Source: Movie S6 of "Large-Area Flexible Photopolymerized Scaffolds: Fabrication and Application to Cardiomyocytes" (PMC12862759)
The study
The authors use ultrashort laser pulses to write thin, flexible, free-standing acrylic polymer (IP-Visio) scaffolds in fibrous, porous or hexagonal patterns, some coated with gold to make them conductive, and test how cardiomyocytes derived from human induced pluripotent stem cells (hiPSC-CMs) interact with them.

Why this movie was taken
It examines the mechanical interaction between cells and scaffold. A fibrous scaffold was suspended between two PDMS rings, to reduce the stiffness imposed by its boundaries, and seeded with 90% hiPSC-CMs and 10% human cardiac fibroblasts in a collagen-based hydrogel; culture was followed over 10 days. Phase contrast, greyscale, no fluorescent marker. Three panels side by side, apparently three different regions of the scaffold. Scale bar 100 µm in each panel. No stimulation is mentioned. Frame interval, exact culture day, the hiPSC line used and whether this scaffold was gold-coated are not clearly stated.

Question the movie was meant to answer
Do the cells and the scaffold fibres move, and if so, how, where and by how much in each region?

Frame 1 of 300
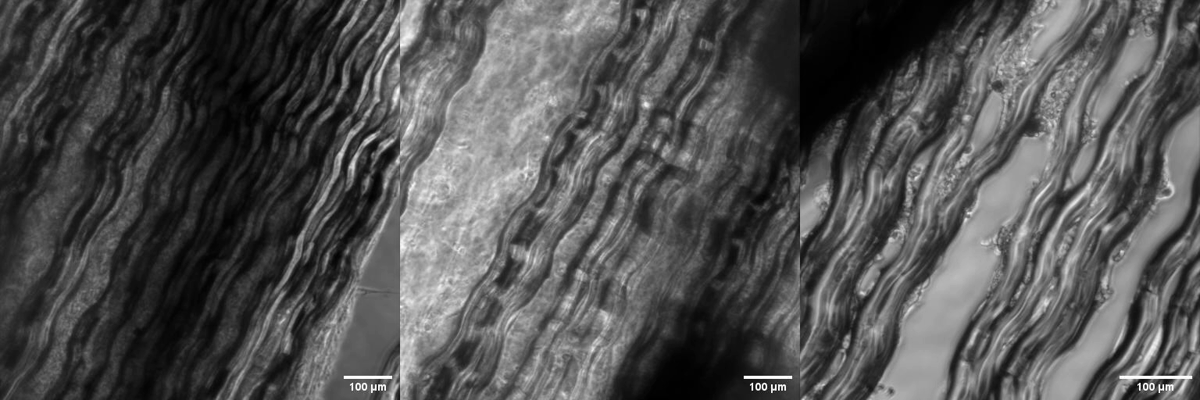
This is a small engineered heart tissue: hiPSC-derived cardiomyocytes with about a tenth cardiac fibroblasts, set in collagen and threaded through a slack polymer scaffold. Human iPSC-derived cardiomyocytes typically beat without stimulation. Spontaneous depolarisation lets calcium in, stores release more, and myosin pulls on actin until calcium is cleared; gap junctions spread the beat between touching cells. Fibroblasts do not beat, but they grip and remodel collagen, helping to carry force to the fibres. Because the soft PDMS rings resist little, the experiment asks whether that force can visibly move the scaffold.

The three regions differ in how cells and fibres are coupled. In the left region, granular cell-and-gel material fills narrow lanes between dense fibres, up to a free edge. The middle region holds a broad, nearly continuous cell-rich sheet flanked by fibre bundles, probably the best place for a beat to spread. In the right region, rounded cells and clumps cling to bundles separated by open gaps, so force would have to pass largely through the fibres themselves.

The fibres are wavy throughout, so they should yield by bending before they stretch. The waviness may be by design or from gel compaction. One frame cannot show beating; this is the reference position, at an unknown phase of any beat.

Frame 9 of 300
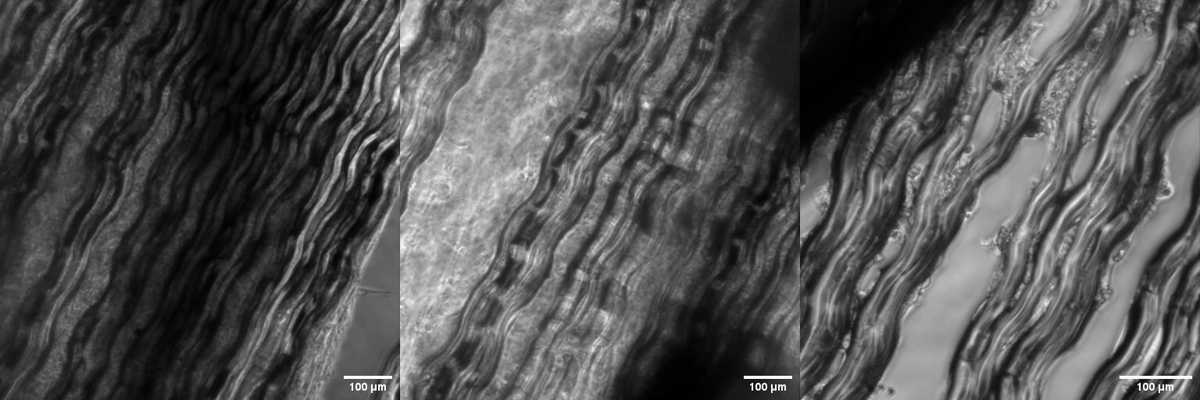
All three regions complete a contraction and begin to relax, so this unstimulated tissue is moving its scaffold. In the middle region, the wavy bundle swings sideways toward the thick dark tissue, away from the broad sheet, reaching about 3 µm from rest near frames 5–6; by frame 9 it has recovered more than half of that. In the left region, the dense bundle shifts nearly 2 µm, near frame 4, away from its free edge and into the tissue, and almost recoils. The bright edge fibre and attached gel travel with it while the open medium beyond shows no shift, which argues against stage movement.

The right region works differently. Granular clumps deform within themselves, with parts moving up to about 1.8 µm in different directions, while the fibres beside the gaps shift only about 0.4 µm. Those clumps are probably the contracting cardiomyocytes, and the fibres yield to them. A quick pull followed by recoil fits a twitch, with myosin releasing as calcium is cleared, rather than slow fibroblast traction. One beat shows no rhythm yet.

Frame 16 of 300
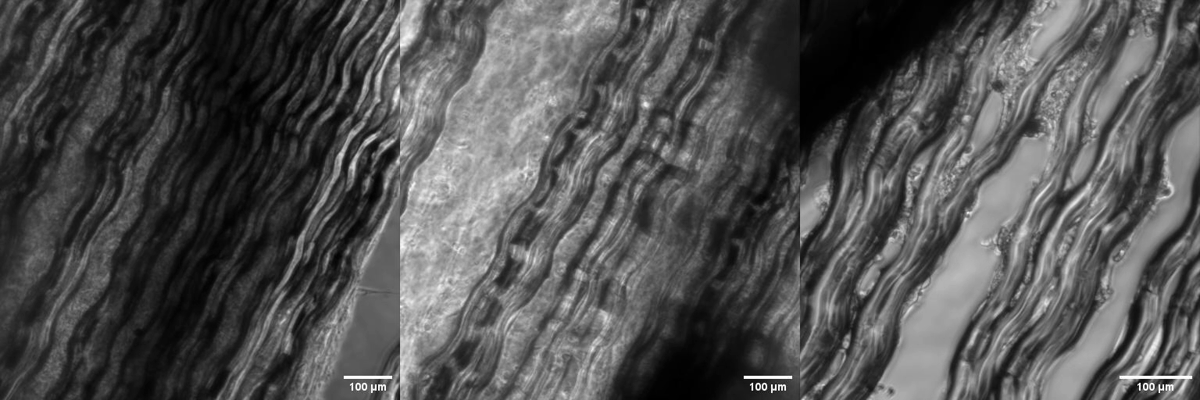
The tissue finishes relaxing and reaches rest in all three regions. The middle bundle gives back its last micrometre or so of sideways bend, the left bundle its last few tenths, and the right-hand clumps regain their resting outlines. The middle bundle recovers fast at first and then more slowly, as expected when cardiomyocyte force falls off while bent fibres and viscous collagen drag it back over a longer time.

No region then moves visibly. This is the pause between beats: probably the cardiomyocytes have cleared their calcium and myosin has let go, so fibre elasticity sets the position. Steady fibroblast tension could persist without showing here, because only changes in force bend the fibres visibly. The resting shapes give a better baseline than the first frame, in which the fibres were already displaced.

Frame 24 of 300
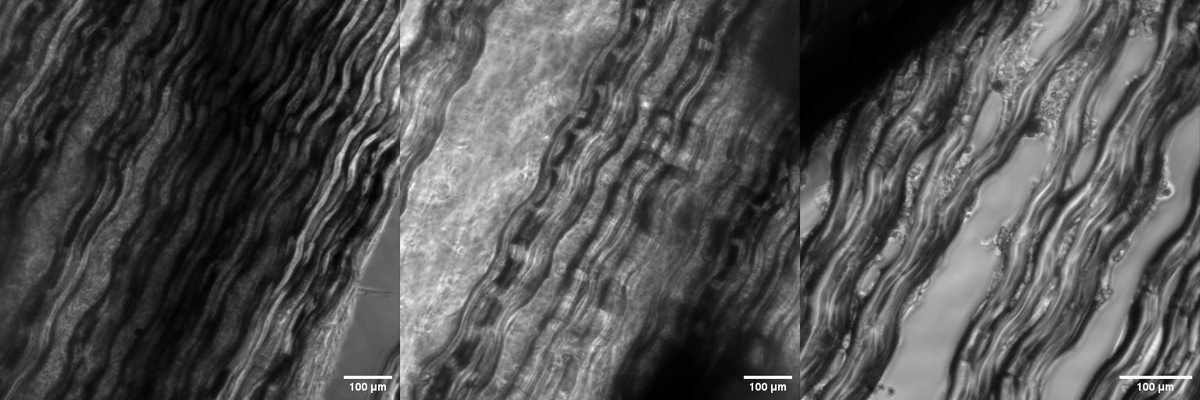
The fibre bundles of the left and middle regions stay relaxed, but another group of cells contracts in the middle region. The end of the broad sheet level with the thick dark tissue shifts by about 0.7 µm away from the bordering fibres, most strongly near frame 23, while the edge of the dark tissue dims. The neighbouring bundle does not follow. Its earlier swing was larger and went the opposite way, so the sheet and dark tissue probably contain a second contractile group, poorly coupled to the one that bends the bundle.

In the right region, a new contraction is just starting by frame 24: the rounded cell on the outer edge of its bundle and the granular clumps begin to shift by a few tenths of a micrometre, while the fibres of the central bundle are still at rest. Movement that starts in the cells and only later in the fibres supports the clumps as the force source there.

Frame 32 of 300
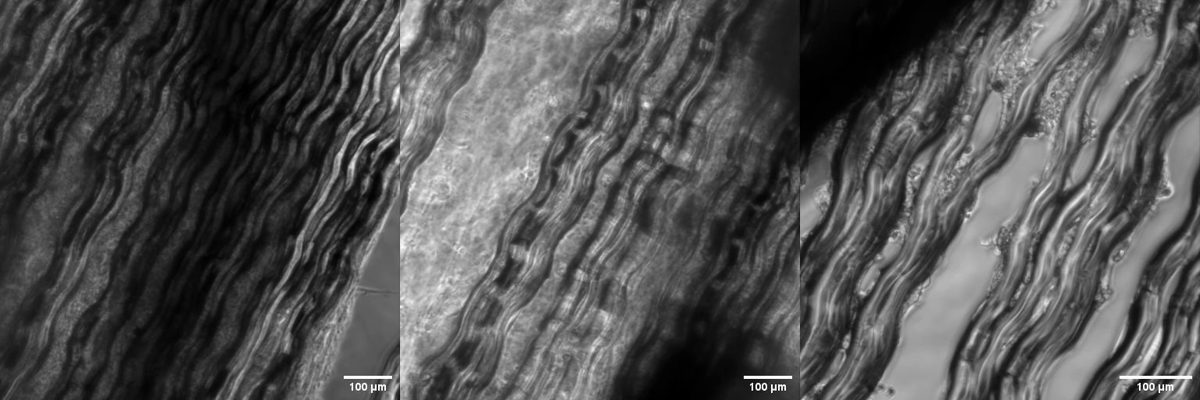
The tissue contracts again in all three regions, each at its own moment. The right-hand clumps shorten and deform first, peaking near frame 29, about 25 frames after their previous beat, and are relaxing by frame 32. Their central fibres lag the main clumps slightly and shift only a few tenths of a micrometre.

In the left region, the dense bundle starts to pull inward near frame 29 and has moved about 1.8 µm by frame 32, close to its full stroke. The edge fibre moves as far as the deeper fibres, so the whole bundle is carried sideways. In the middle region, the bundle has swung just over 1 µm toward the dark tissue and is still accelerating. At the same time, the end of the sheet farther from the dark mass starts to shift away from the bundle, so the sheet's movement is not just passive drag.

A second onset roughly 30 frames after the first suggests repeated spontaneous beating in the left and middle regions. Because the three regions may have been filmed separately, their relative timing cannot show whether one excites another.

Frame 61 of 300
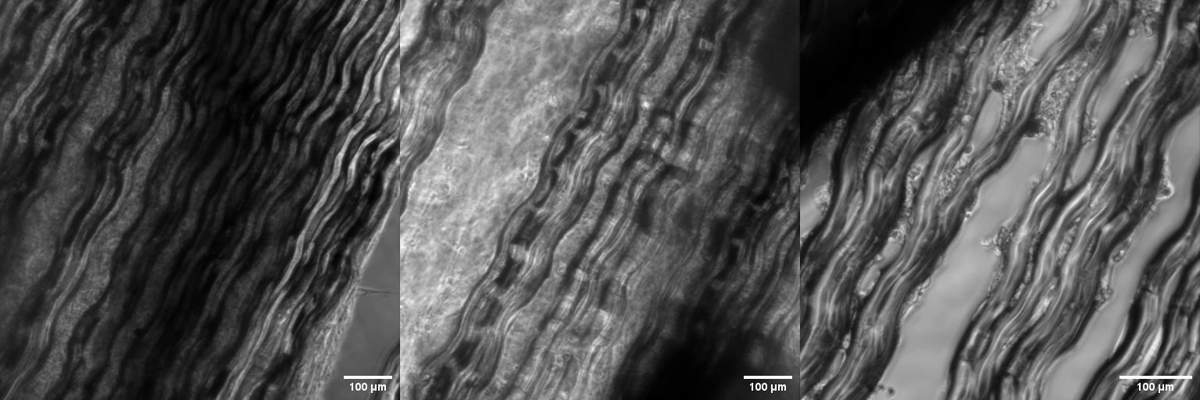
The tissue is now beating repeatedly. The left bundle peaks near frame 33, nearly 2 µm from rest, and springs back by about frame 39. The middle bundle peaks near frame 36, displaced about 3.3 µm toward the dark tissue, and is essentially at rest by frame 42. These peaks follow the previous ones by about 29 and 30 frames. The right-hand clumps finish one beat and complete another near frame 54, again 25 frames after the last.

In the middle region, the end of the sheet farther from the dark mass pulls away from the bundle by up to about a micrometre near frame 35, then recoils. The bordering fibres keep the bundle's timing instead. Sheet and bundle therefore tug in opposite directions with little effect on each other's main movement.

A long still pause follows. At frame 61, the left and middle bundles are each starting another pull, with a displacement of about half a micrometre. Repetition with a rest between beats fits spontaneous cardiomyocyte pacing and makes focus change a poor explanation.

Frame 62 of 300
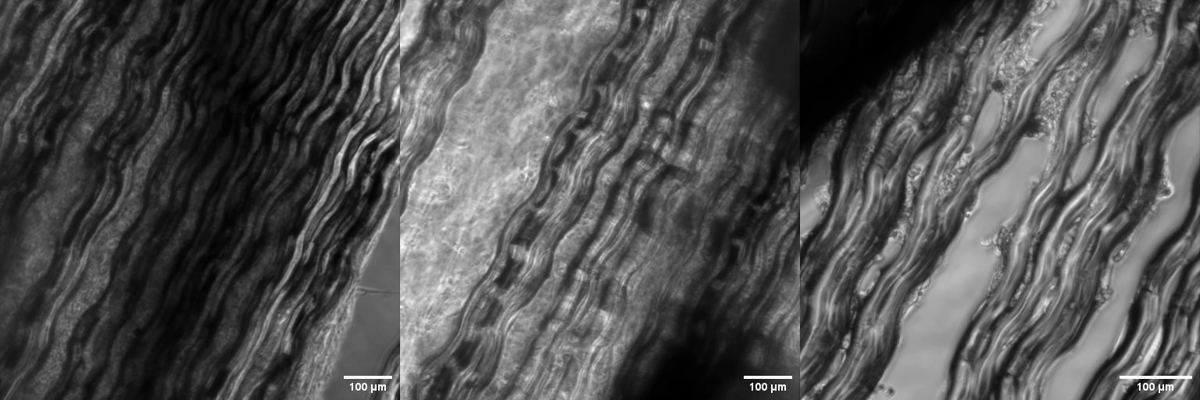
The tissue is in the upstroke of a contraction in two regions. In this single frame, the middle bundle moves almost a further micrometre toward the dark tissue, from about 0.4 to 1.3 µm, and the left bundle moves about half a micrometre farther from its free edge, from about 0.5 to 1.1 µm. Both follow the direction of the earlier beats. Calcium is probably still rising in the cardiomyocytes, so cross-bridges are being recruited faster than the bent fibres can resist.

The bordering fibres of the broad sheet move with the bundle, though less far, so the load falls off toward the sheet. The right-hand clumps remain relaxed and their gaps unchanged, between beats of their own rhythm.

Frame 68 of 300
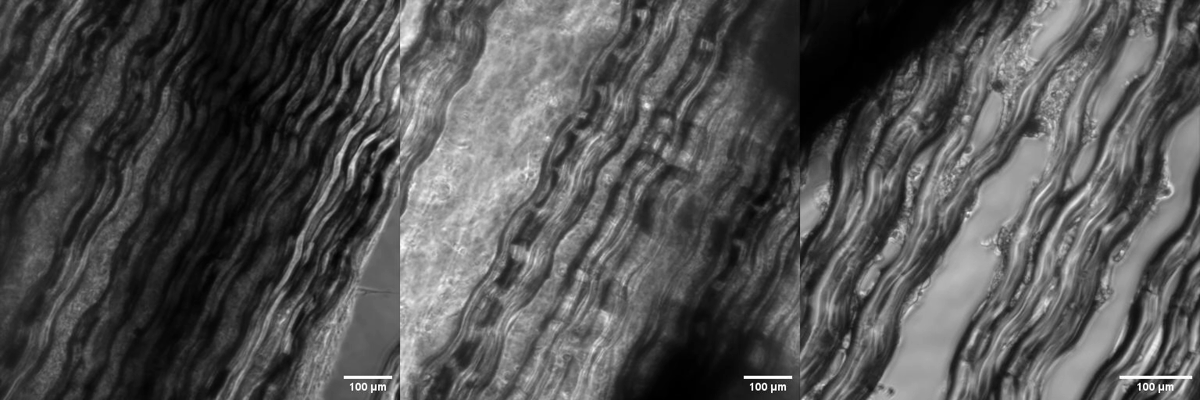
The left and middle bundles reach full contraction and turn back toward rest. The left bundle peaks near frame 65 and the middle bundle near frame 66, each about 30 frames after its last beat. By frame 68, the left has recovered nearly half its 2 µm stroke, while the middle still holds about 2.4 µm of its 3 µm displacement. This change of direction within a few frames is the pull and recoil of a twitch, with force ending as calcium is removed and slack fibres storing the bend elastically until release.

In the middle region, displacement grows across the bundle, from about 2.5 µm in fibres bordering the sheet to about 3.5 µm beside the dark tissue. The pull therefore probably originates in or near that dark, thick tissue and fades toward the sheet. The right-hand clumps and fibres stay relaxed throughout.

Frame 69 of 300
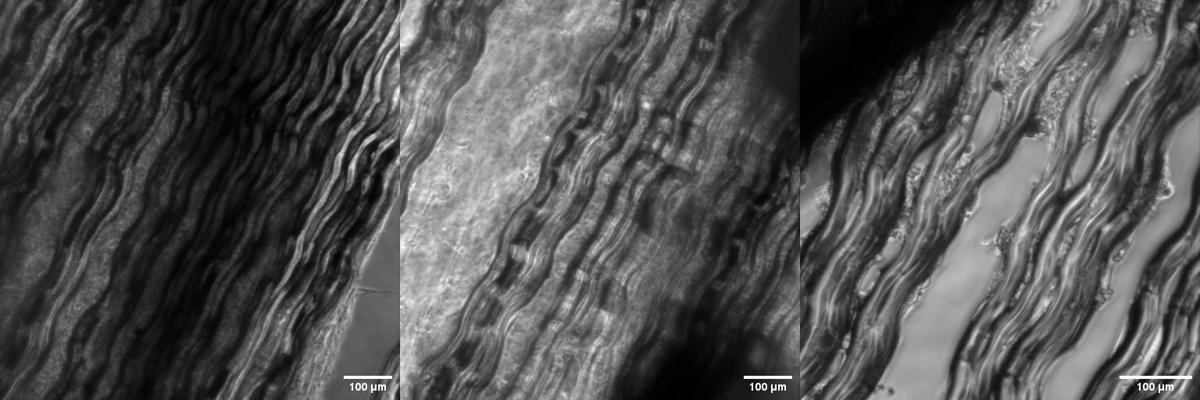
The tissue is relaxing. In one frame, the middle bundle slides back almost a micrometre toward its resting place, from about 2.4 to 1.5 µm of displacement, and the left bundle recovers about 0.4 µm. Both move opposite to their pull, along the same path. Recoil almost as quick as the upstroke suggests that cardiomyocyte force is collapsing while the bent fibres and stretched collagen still store enough energy to spring back.

The fibres bordering the broad sheet return with the bundle, so they remain mechanically attached to it. The right-hand clumps are at rest and their fibres show no movement at this moment.

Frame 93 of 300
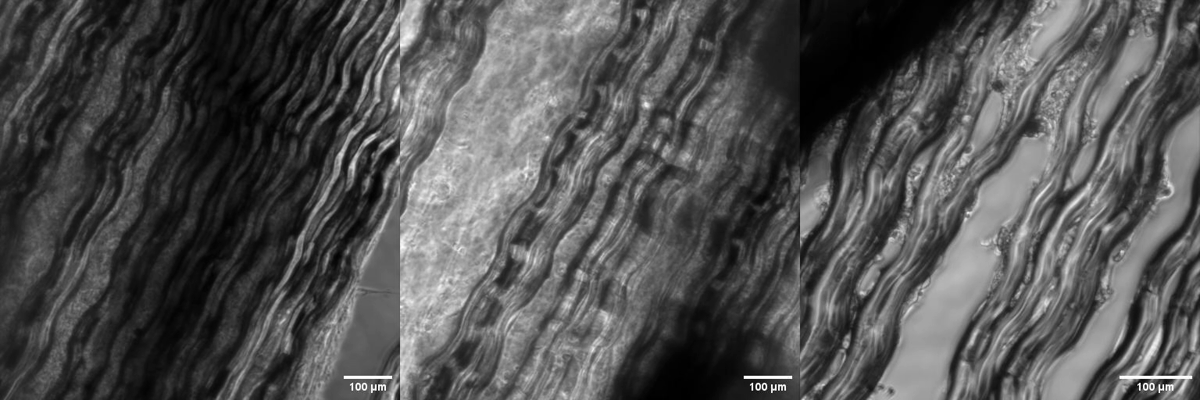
The tissue completes its relaxation, rests and begins another beat. The left and middle bundles are nearly back in place by about frame 71 and hold there for about 20 frames. At frame 93 both are pulling again, the middle by about 1.3 µm and the left by about 0.5 µm. The right-hand clumps complete one whole contraction between about frames 73 and 82, peaking near frame 77, so their rhythm is faster: a beat every 23–25 frames so far.

During the bundle's pause, the middle region's second contractile group fires again. The end of the sheet level with the dark mass shifts away from the bundle near frame 78 and the farther end near frame 84, each by up to about a micrometre. The delay between the ends is about half the roughly 12 frames seen last time. The bundle stays put meanwhile. Sheet cells therefore contract more slowly and separately, and are probably joined to the bundle by too few gap junctions to share its pacemaker, though their cell types are unmarked.

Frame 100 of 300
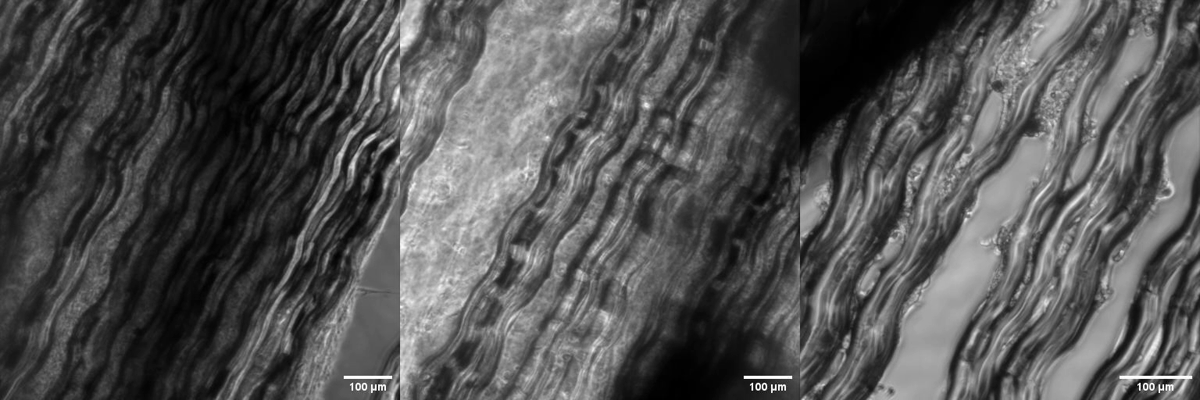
The tissue contracts in all three regions. The left and middle bundles both peak near frame 97, close to 2 and 3 µm from rest, and have recovered about half their stroke by frame 100. Each follows its previous beat by about 31 or 32 frames, and the direction and size are the same, so the same cells are probably pulling on the same fibres at every beat.

The right-hand clumps begin to deform near frame 96 and are close to full contraction at frame 100, 23 frames after their last beat. Granular material shifts inside the clumps while the central fibres move only about 0.4 µm. Cells that contract strongly within themselves yet hardly move the scaffold are probably holding the bundle at too few points, or pulling against each other.

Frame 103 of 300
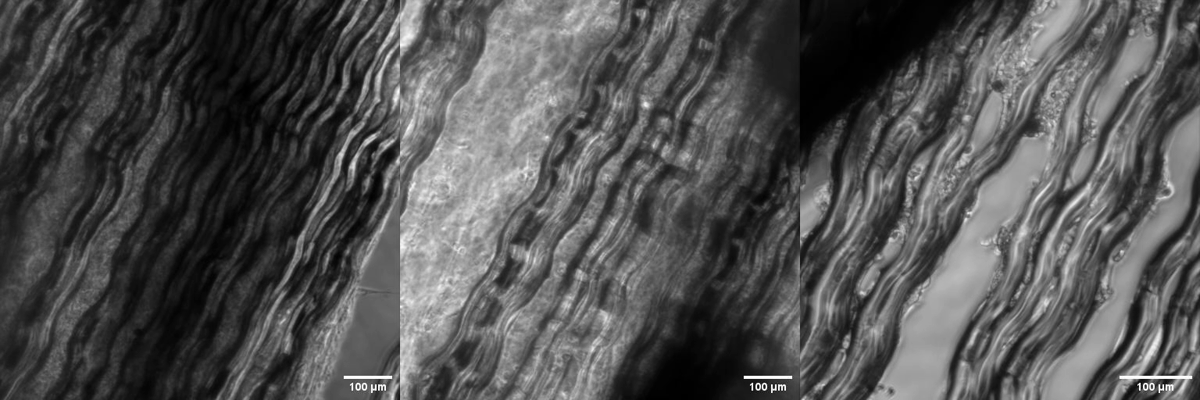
The tissue relaxes. In three frames, the middle bundle returns from about 1.5 to 0.2 µm and the left bundle from about 1.1 to 0.2 µm, so both beats are nearly over. The recoil retraces the pull, which shows that fibres and gel behave mainly as elastic springs over one beat.

The right region lags because its contraction began later. The large granular clumps are still mostly shortened, while the rounded cell on the bundle's outer edge has already almost let go and the central fibres are halfway back. Cells in the same region thus share one beat but release at slightly different times, perhaps because they differ in calcium clearance or mechanical load.

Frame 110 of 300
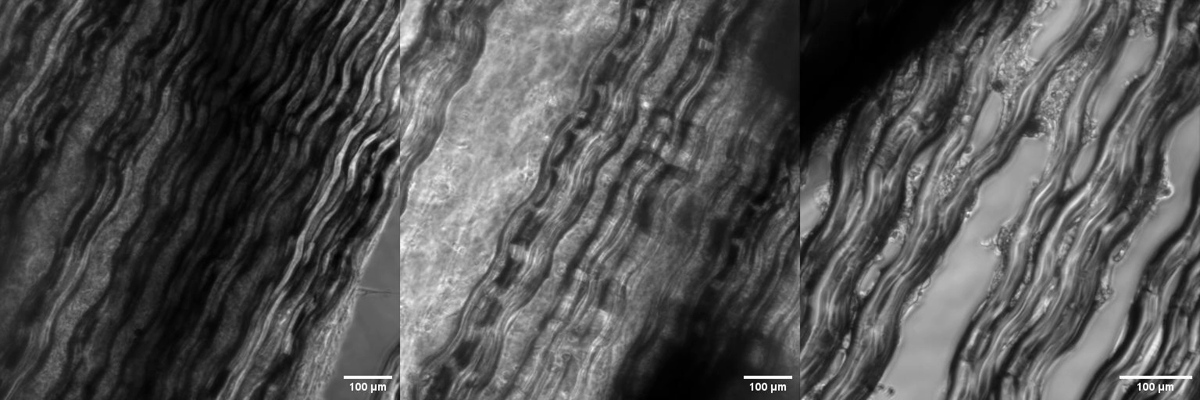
The tissue comes to rest. In the right region, the clumps lose the last of their contraction by about frame 106 and the central fibres drift back a few tenths of a micrometre, so the shift of fibres and clumps here is the recoil at the end of a beat. The granular masses regain their resting texture, and the dark clump at the fork returns to its place. The force came from cells on the bundle itself, rather than from a pull somewhere else.

The left and middle bundles settle their last few tenths of a micrometre and stop. This slow tail, after quick recoil, probably reflects viscous drag from gel and medium on fibres no longer pulled by myosin. By frame 110 all three regions are in the pause between beats, with fibres back on their earlier resting lines.

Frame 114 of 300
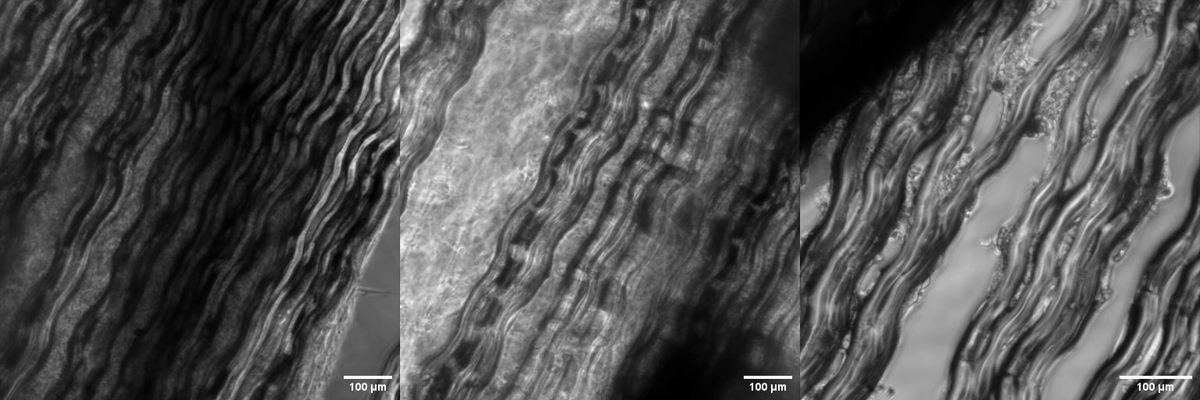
The tissue rests between beats in all three regions. The bundles, the sheet margin and the right-hand clumps hold their positions to within about 0.2 µm, with no pull or recoil. The right-hand fibres and clumps stay where their last beat left them, on their earlier resting lines.

This stillness is diastole in an actively beating tissue. Spontaneous cardiomyocytes would be depolarising slowly toward threshold during such a pause, but that is electrical and cannot be seen here. The return to the same resting place shows that repeated bending has not yet slackened the scaffold or pulled cells loose.

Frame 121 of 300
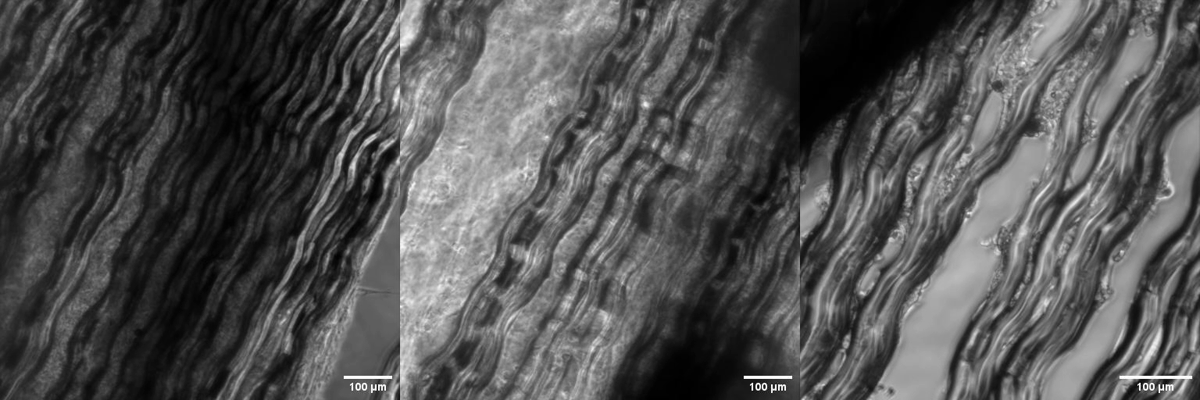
The right region starts a new contraction. From about frame 120 the granular clumps and the rounded cell on the outer edge of the bundle shift by about half a micrometre, while the central fibres have moved only about 0.2 µm. The cells lead and the fibres follow, again placing the force in the clumps. Slack fibres beside open gaps are free to swing, so their small response suggests that the clumps are weakly anchored to them or pull in opposing directions.

The left and middle bundles stay at rest, still in their pause of about 20 frames between contractions. The sheet does not pull either. The right region is thus beating on its own shorter interval, as expected of an island of cells with its own pacemaker, although it may have been filmed at another time.

